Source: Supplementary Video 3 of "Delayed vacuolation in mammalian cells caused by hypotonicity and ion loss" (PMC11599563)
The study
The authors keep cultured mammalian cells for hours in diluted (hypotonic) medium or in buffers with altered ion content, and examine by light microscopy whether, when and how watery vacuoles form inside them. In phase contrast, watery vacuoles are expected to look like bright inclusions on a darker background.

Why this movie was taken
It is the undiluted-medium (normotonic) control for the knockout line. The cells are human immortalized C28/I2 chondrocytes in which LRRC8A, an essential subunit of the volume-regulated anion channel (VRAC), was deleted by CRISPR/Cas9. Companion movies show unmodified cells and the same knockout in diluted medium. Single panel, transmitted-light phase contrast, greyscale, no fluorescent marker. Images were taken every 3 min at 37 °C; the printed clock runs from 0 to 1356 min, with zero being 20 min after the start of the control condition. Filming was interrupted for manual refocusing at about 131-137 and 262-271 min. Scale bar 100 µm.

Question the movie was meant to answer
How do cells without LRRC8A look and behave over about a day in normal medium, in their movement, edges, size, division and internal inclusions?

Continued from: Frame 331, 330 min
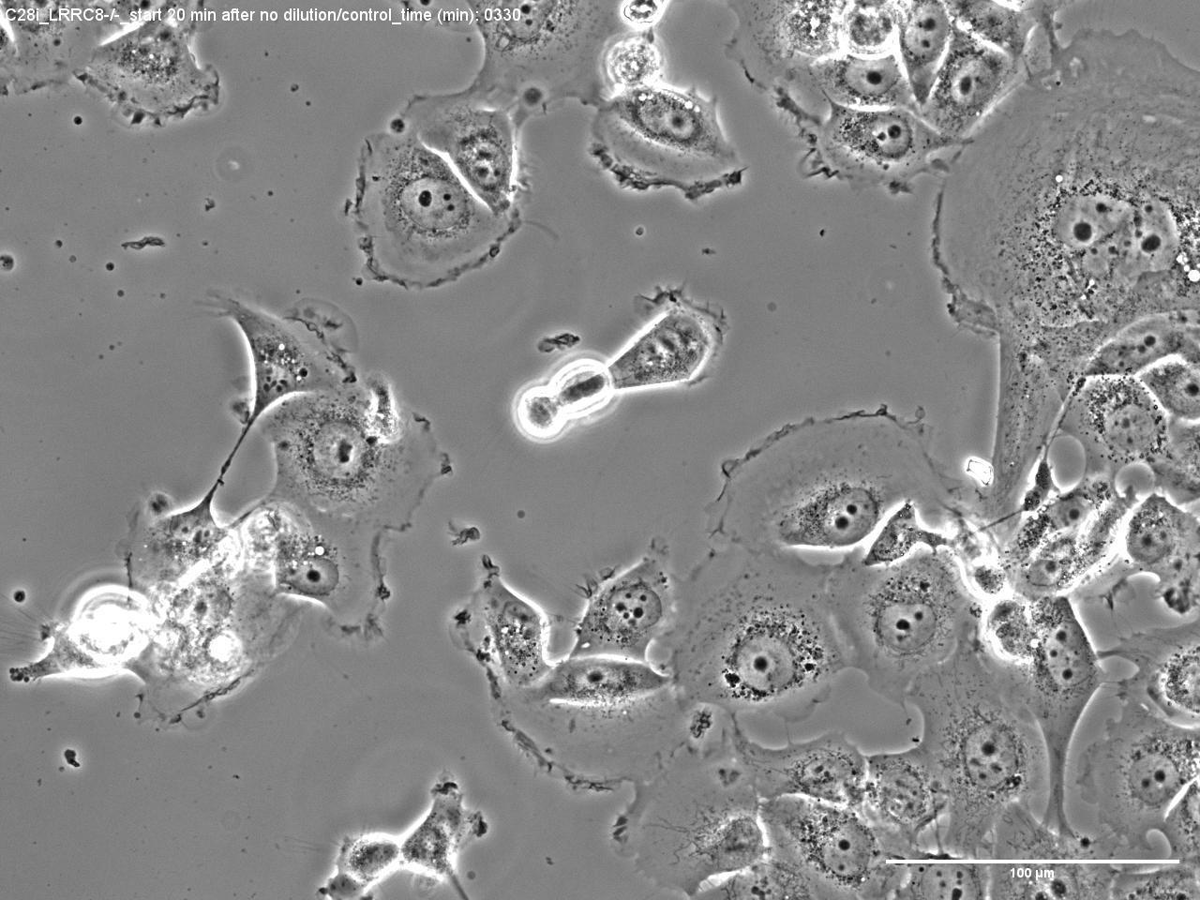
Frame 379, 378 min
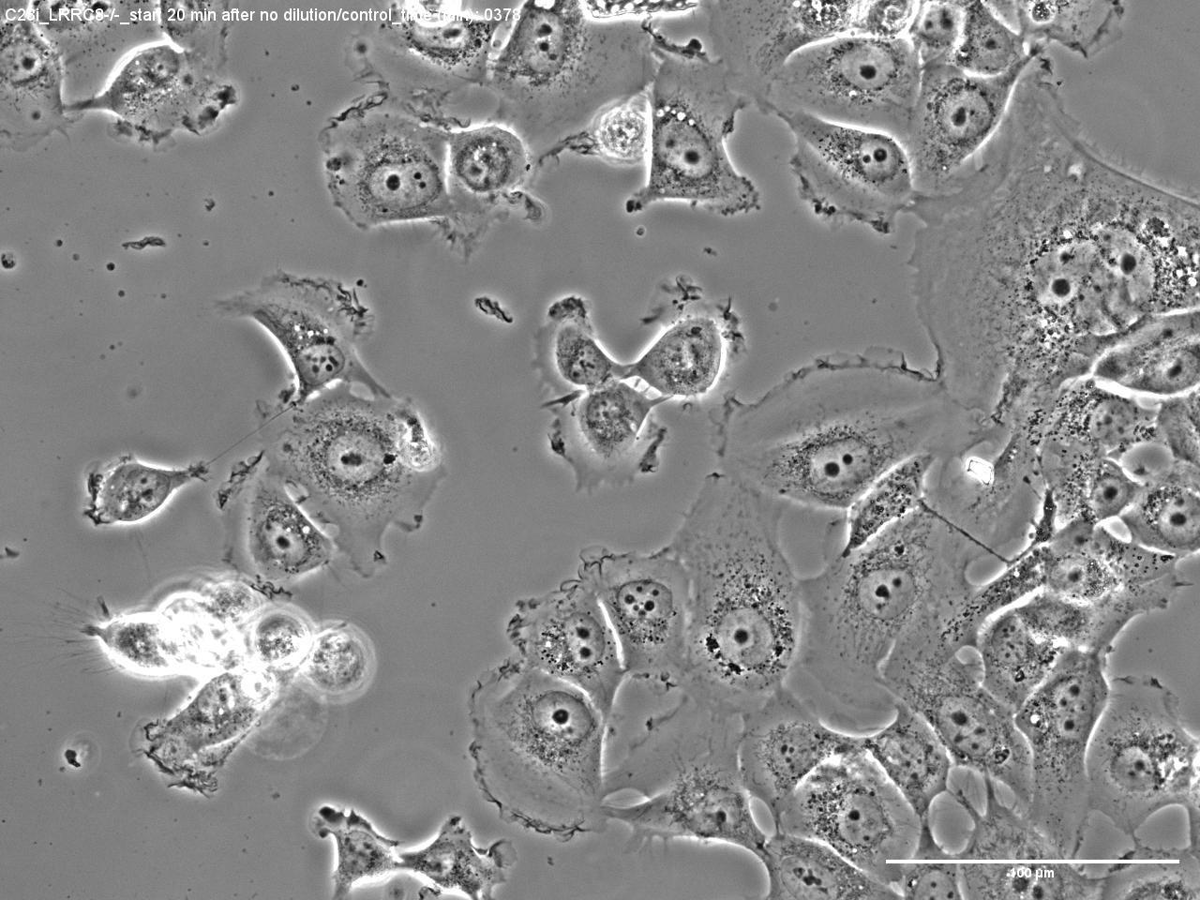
The knockout cells finish another division and return quickly to crawling. The furrowed sphere at 330 min separates, its daughters already put out ruffles by 342, and they are flattening beside their old neighbour at 378, so rebuilding adhesion takes roughly half an hour. The newly divided pair in the right group also flattens. The bottom-edge pair still ruffles at opposite ends of a narrow neck.

The earlier daughters' link thins to a fine thread by 338 min. The lower daughter pulls free of the clump between 362 and 370, still apparently joined by that thread, so either a bridge remnant or a membrane tether remains possible. Another attached cell also leaves, while refractile spheres stay behind.

The binucleate cell keeps its upper left front roughly where it was, creeping forward a few micrometres, but between 345 and 354 min its upper right flank pulls back about 40 µm into a taut, straight margin with trailing fibres. Probably its adhesions there gave way under contraction. Bright inclusions of 2-4 µm lie near its nuclei and in an upper cell, no larger than before. They could be macropinosomes, lipid or small vacuoles, and no large watery vacuoles are evident.

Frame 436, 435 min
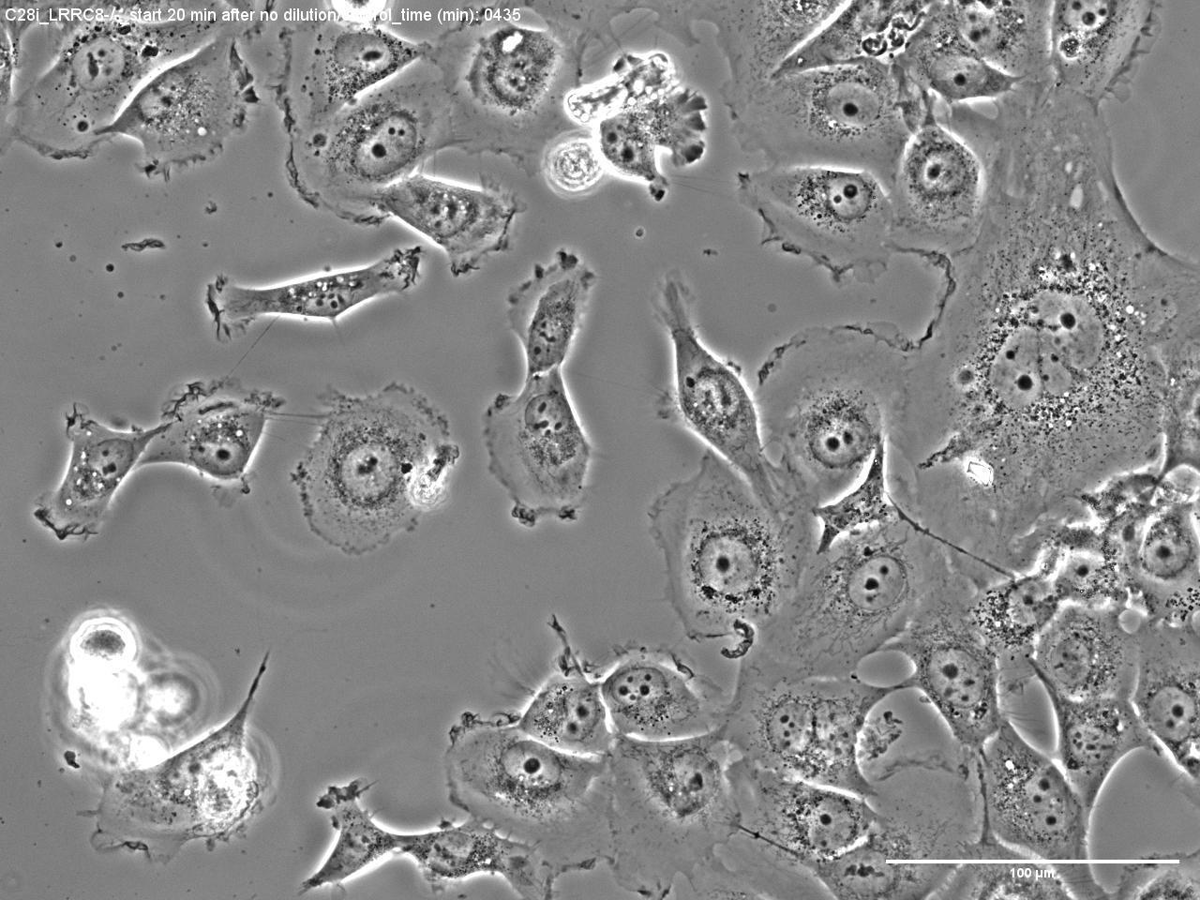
The knockout cells are dispersing, taking up fluid at their ruffles, while another probably enters mitosis. At the refractile clump, the cell held by fibres at its left edge becomes a bright sphere by 388 min. A dark central bar, visible from about 385 and still present at 435, is probably aligned chromosomes, although no cleavage follows.

The attached cell beneath the clump extends a process that touches the cell above by 402 min. They part by 411, leaving a thin strand. The upper cell swings its ruffled front away and joins the small left cell. Their large neighbour, losing contacts, becomes a disc ruffling almost all around, probably protruding without a dominant front. In the central trio, one cell leaves by 397 and becomes spindle-shaped; the other two stay end to end.

The binucleate cell's nuclei move about 30 µm down-left as its lower flank respreads. In the upper left cell a bright droplet of about 2.5 µm appears against the ruffles at 384 min and moves toward the nucleus by 387-396, and specks form behind the small left cell's ruffles near 430. This fits macropinocytosis. Similar 1-3 µm inclusions surround the binucleate cell's nuclei; large watery vacuoles remain absent.

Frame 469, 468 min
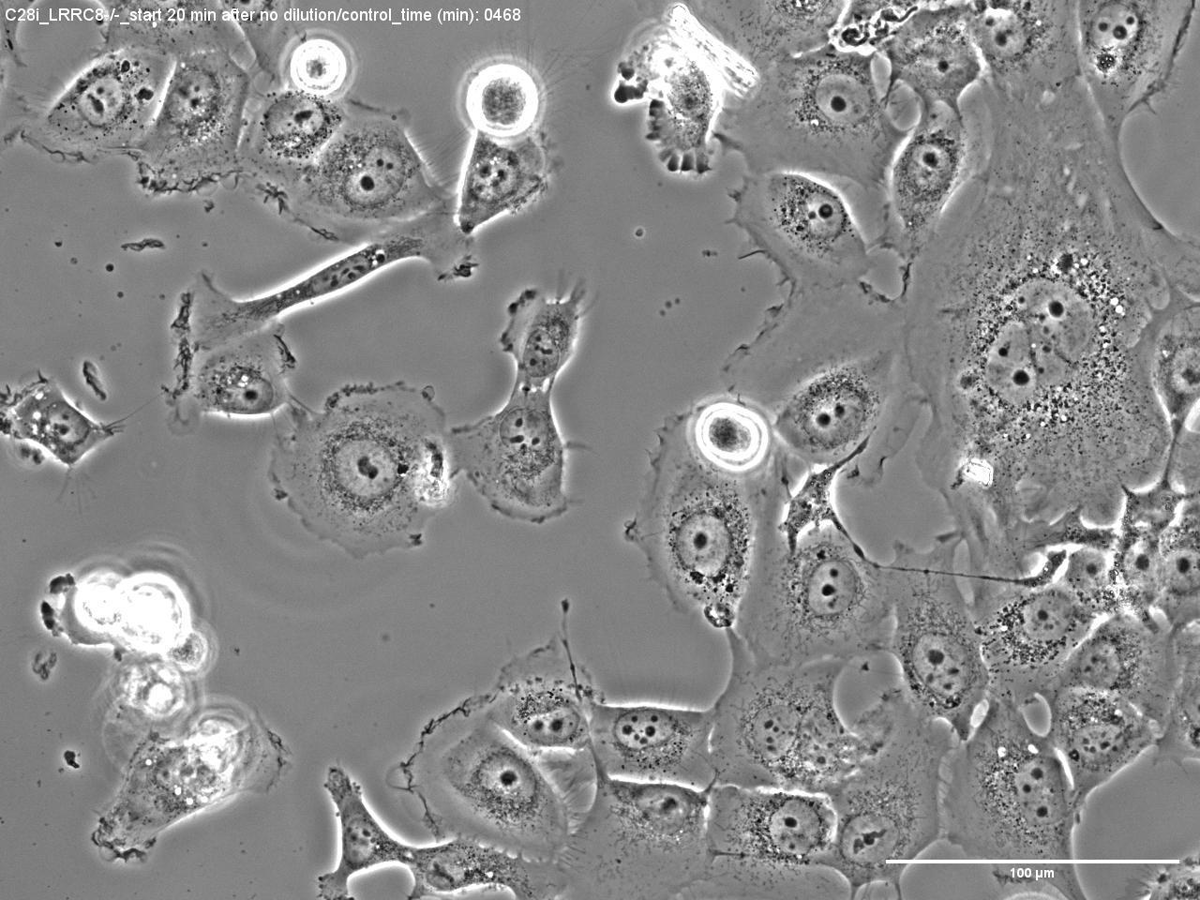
The knockout cells send a new wave into rounding, probably mitotic. The central spindle-shaped cell withdraws its processes by 440 min and is a sphere by 446, staying attached beside its neighbour without cleaving by 468. An upper cell narrows by 453 and is a sphere by about 459, ringed by fine fibres that probably preserve anchorage. A third sphere appears at the top edge, its origin out of view.

At the refractile clump, dark, globular protrusions push out beside the sphere suspected of mitosis from 446 min. They are probably blebs, common as cells leave mitosis, but the clump would hide a cleavage, so division is unproven.

The small left cells pull apart, thinning their link until it breaks between 457 and 462 min, probably under opposing traction. One moves about 20 µm outward; the other joins the elongated cell. The end-to-end pair meets the disc-shaped cell.

The small left cell again gathers bright specks behind its ruffles at 438-441 min, and a droplet of about 3 µm lies beside its nucleus by 447, fitting macropinocytosis. Inclusions of 1-3 µm persist near the binucleate cell's nuclei, without coalescing into large watery vacuoles.

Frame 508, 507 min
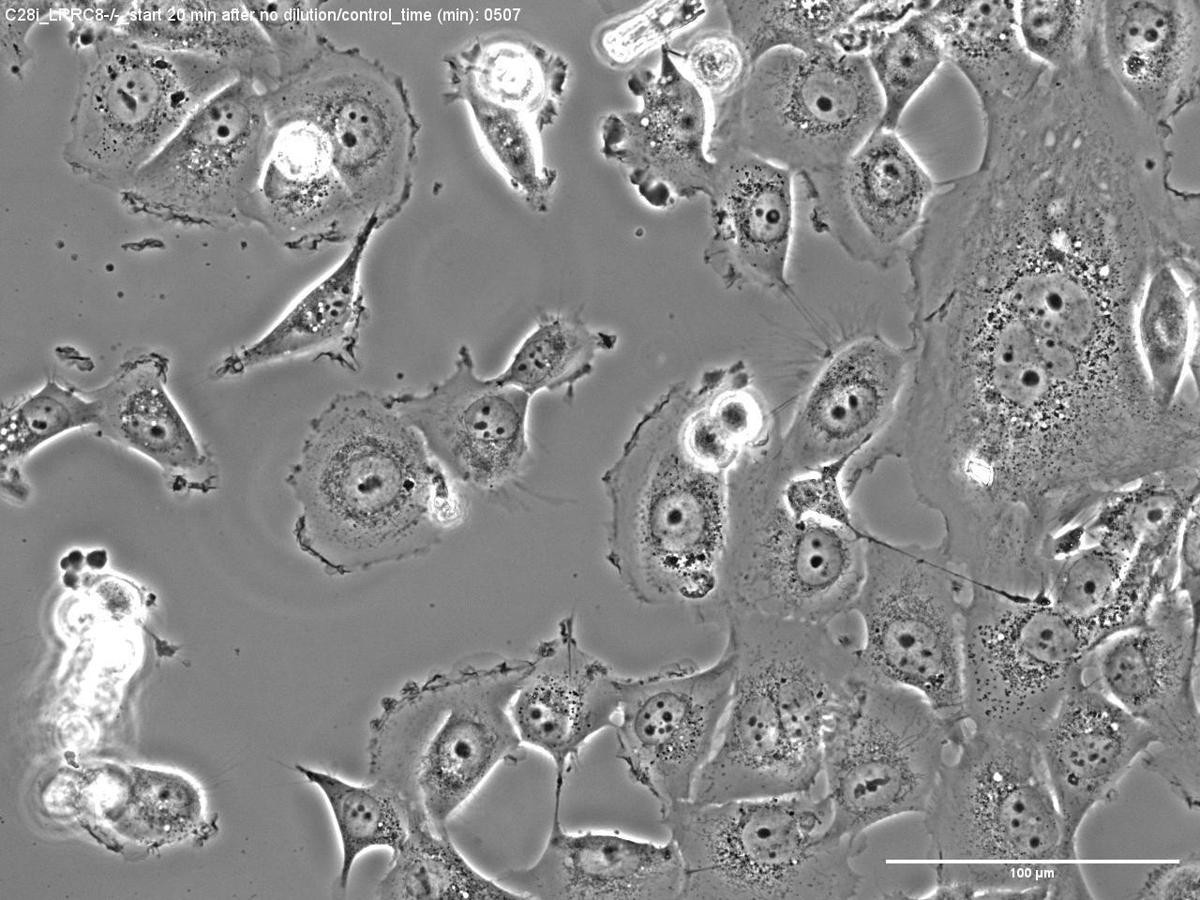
The knockout cells turn the latest rounding wave into division. The central sphere, round since 446 min, is cleaving by 474 and is two spheres by 480, so rounding to cleavage took about half an hour. By 507 the daughters still sit on their neighbour, with ruffles beside them. The upper sphere appears doubled from 495 min and bears ruffles on both sides by 507, probably a second division, though the daughters overlap. The sphere beside the upper-left group shifts between its neighbours without a clear cleavage.

Among the left cells, the elongated one draws out a tether, then recoils by 501 min. Its former companion rounds partly at 489 and respreads by 507, now touching the far-left cell, so this was contraction during crawling rather than mitosis. The attached cell under the clump meets a lower neighbour's process by 495, then separates.

The lower group pulls open angular gaps spanned by strands, so these clear areas are intercellular. Irregular bright patches stand out above the binucleate cell's nuclei, possibly clustered inclusions, but large watery vacuoles remain unproven.

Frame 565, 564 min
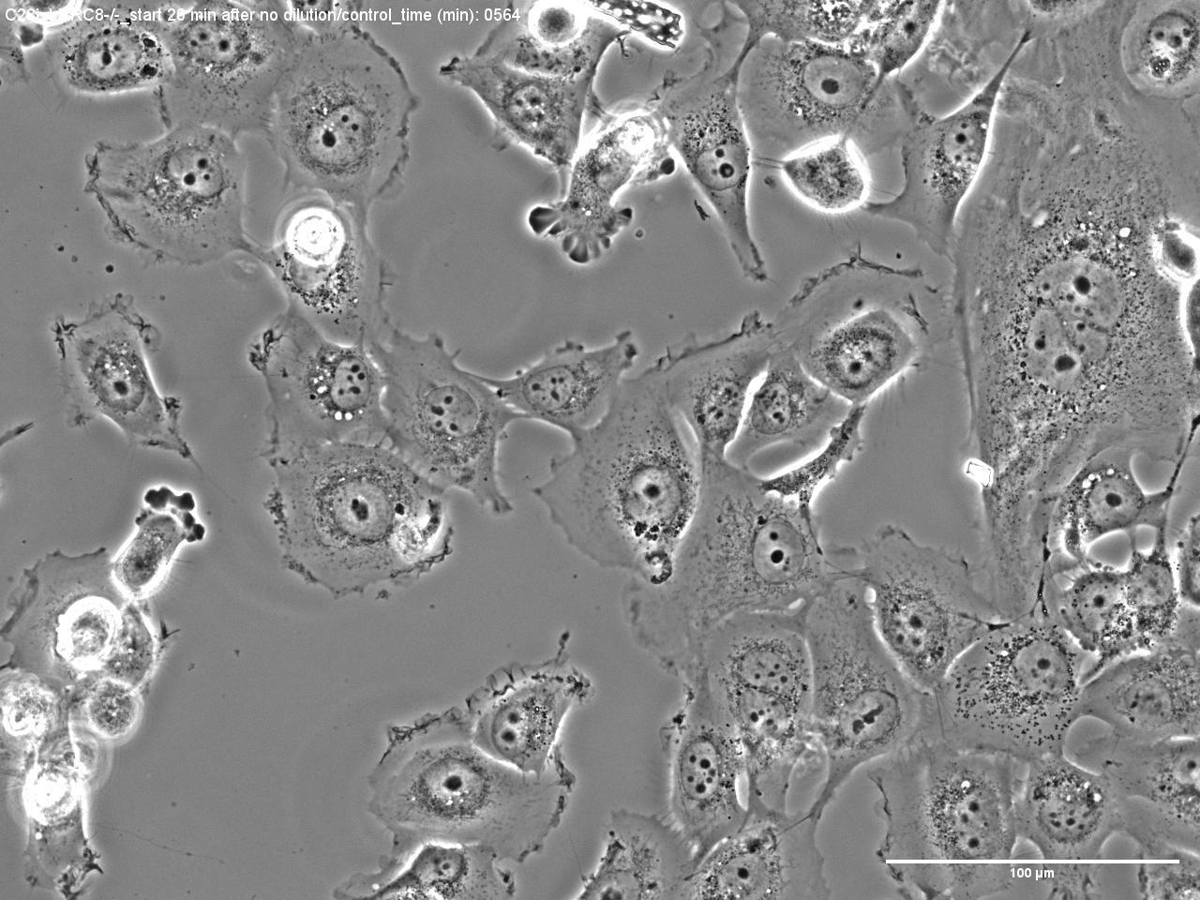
The knockout cells are reassembling contacts on the left, while the giant cell briefly shows the movie's largest vacuole candidate so far. Above its nuclei a smooth pale oval reaches about 20 by 10 µm at 531 min, then shrinks from roughly 130 to 30 µm² by 558 and brightens. Its interior is as light as bare substrate, and dark ruffle-like material borders one end at 525-531. It could be a watery vacuole, but a hole through the thin lamella, closing under a ruffle, fits at least as well. Either way it does not last.

The spindle-shaped cell crawls down to the disc-shaped cell by 536 min and flattens against it and its neighbour. The end-to-end pair also reaches the central group by 564, while two lower cells pull away from theirs. The central daughters flatten by about 554 min, some 75 minutes after separating, perhaps because they had settled on another cell. A spindle-shaped cell beside the binucleate cell is a sphere by 522-526 and cleaves at 540-543, another division. The upper sphere stays round beside its spread partner.

Discrete round inclusions of roughly 3 µm persist in the newly joined cell, one of the cells that gathered droplets at its ruffles, so macropinosomes are likely there, with lipid possible.

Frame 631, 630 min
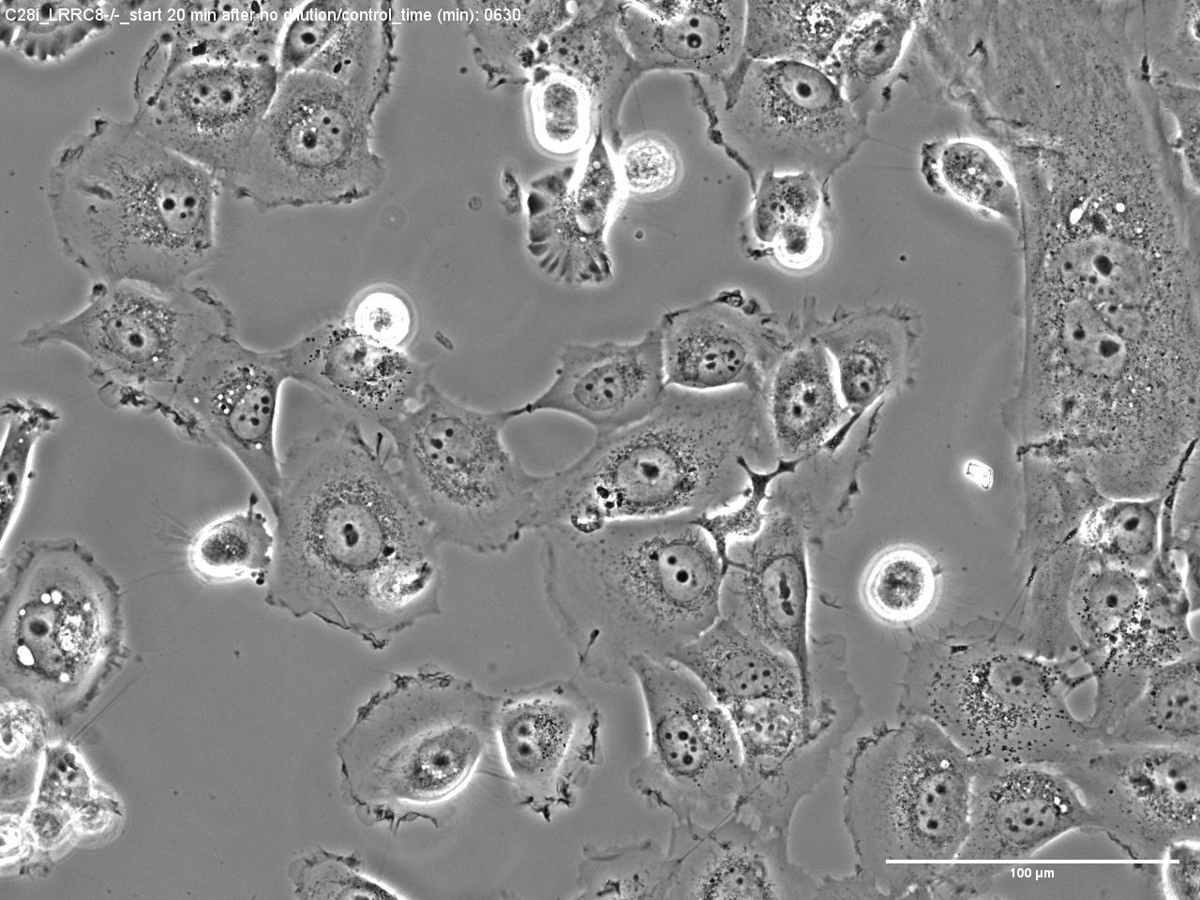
The knockout cells are breaking up the left clump, and one now holds persistent vacuole candidates. As the sphere over its attached member flattens by 575-586 min, a spread cell appears with several bright bodies of about 3-7 µm and a mottled mass beside its nucleus. It pulls free by 619 with these intact. They might be watery vacuoles, lipid or phagosomes around an engulfed remnant. Having been hidden before, they need not have formed now.

A small cell also escapes, led by thick, dark, globular protrusions, probably blebs, and trailing fibres, and lodges against the disc-shaped cell.

An upper cell rounds by 570 min and cleaves at about 588; one daughter is flattening by 620. Others become spheres upper centre and at right by about 621, the right-hand one with a dark central bar, probably aligned chromosomes, so both are probably in mitosis. The sphere beside the upper-left group remains uncleaved, making mitosis unlikely; its spread partner carries it.

The giant cell's pale oval is gone by about 576 min. It withdraws its left flank another 15-20 µm, keeping bright inclusions of about 3-4 µm.

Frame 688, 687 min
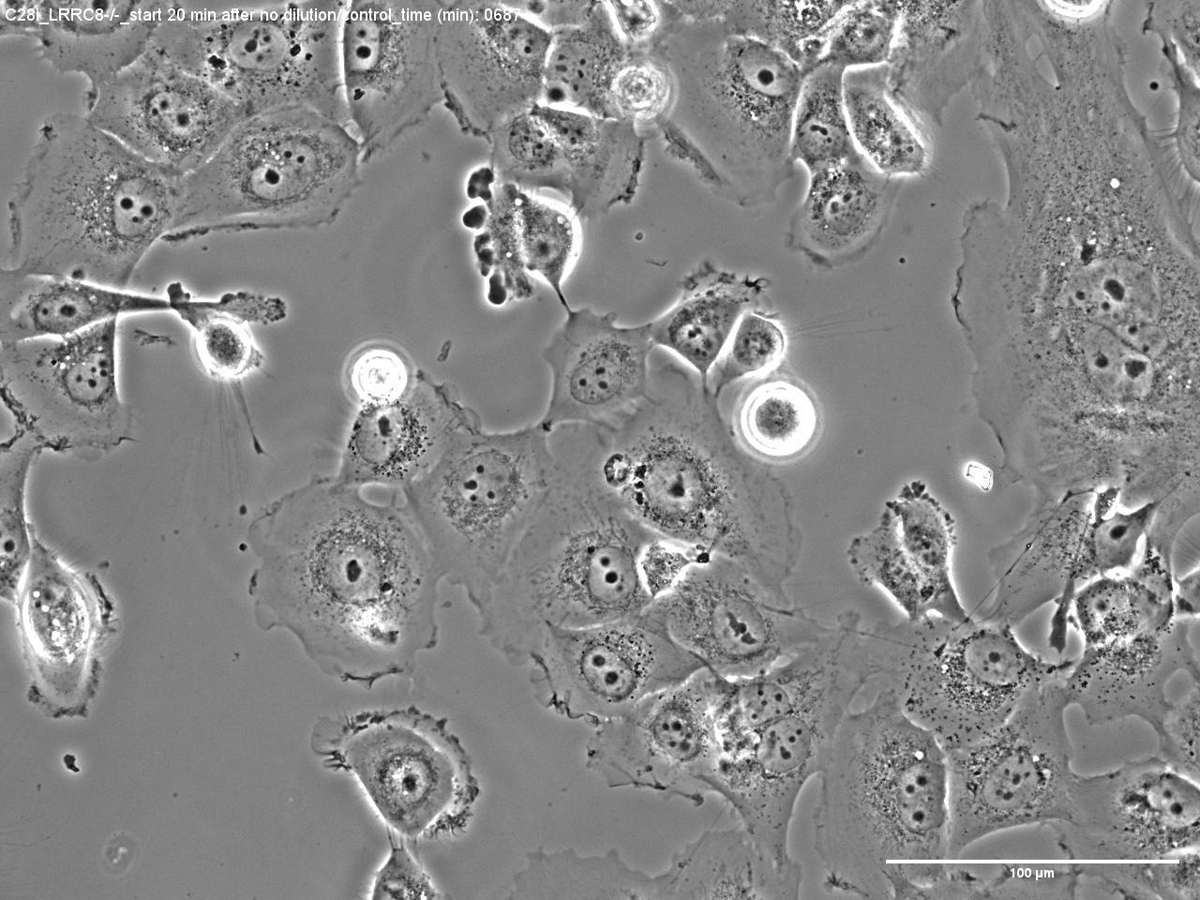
Two of the knockout cells' suspected mitoses are confirmed and another cell probably enters one. The right-hand sphere is two cells by 640 min and both bear ruffles by 649, so here recovery takes about ten minutes. The upper-centre sphere doubles by 640 and flattens by 687. The last round daughter of the earlier upper division spreads by 668-678, so respreading time varies widely.

In the central group, one nucleus loses its distinct nucleoli by about 649 min, suggesting prophase. The cell pulls in its lamella over fine fibres and is a sphere by 678, uncleaved at 687.

The lower pair separates and one partner joins the central group. The escaped small cell crawls toward the left cells, elongates, then rounds again.

The binucleate cell re-extends its left flank about 20 µm. Most of its larger bright inclusions are gone, so they are not accumulating, although focus could contribute. The left vacuole candidate keeps bright bodies, but its contraction obscures their size.

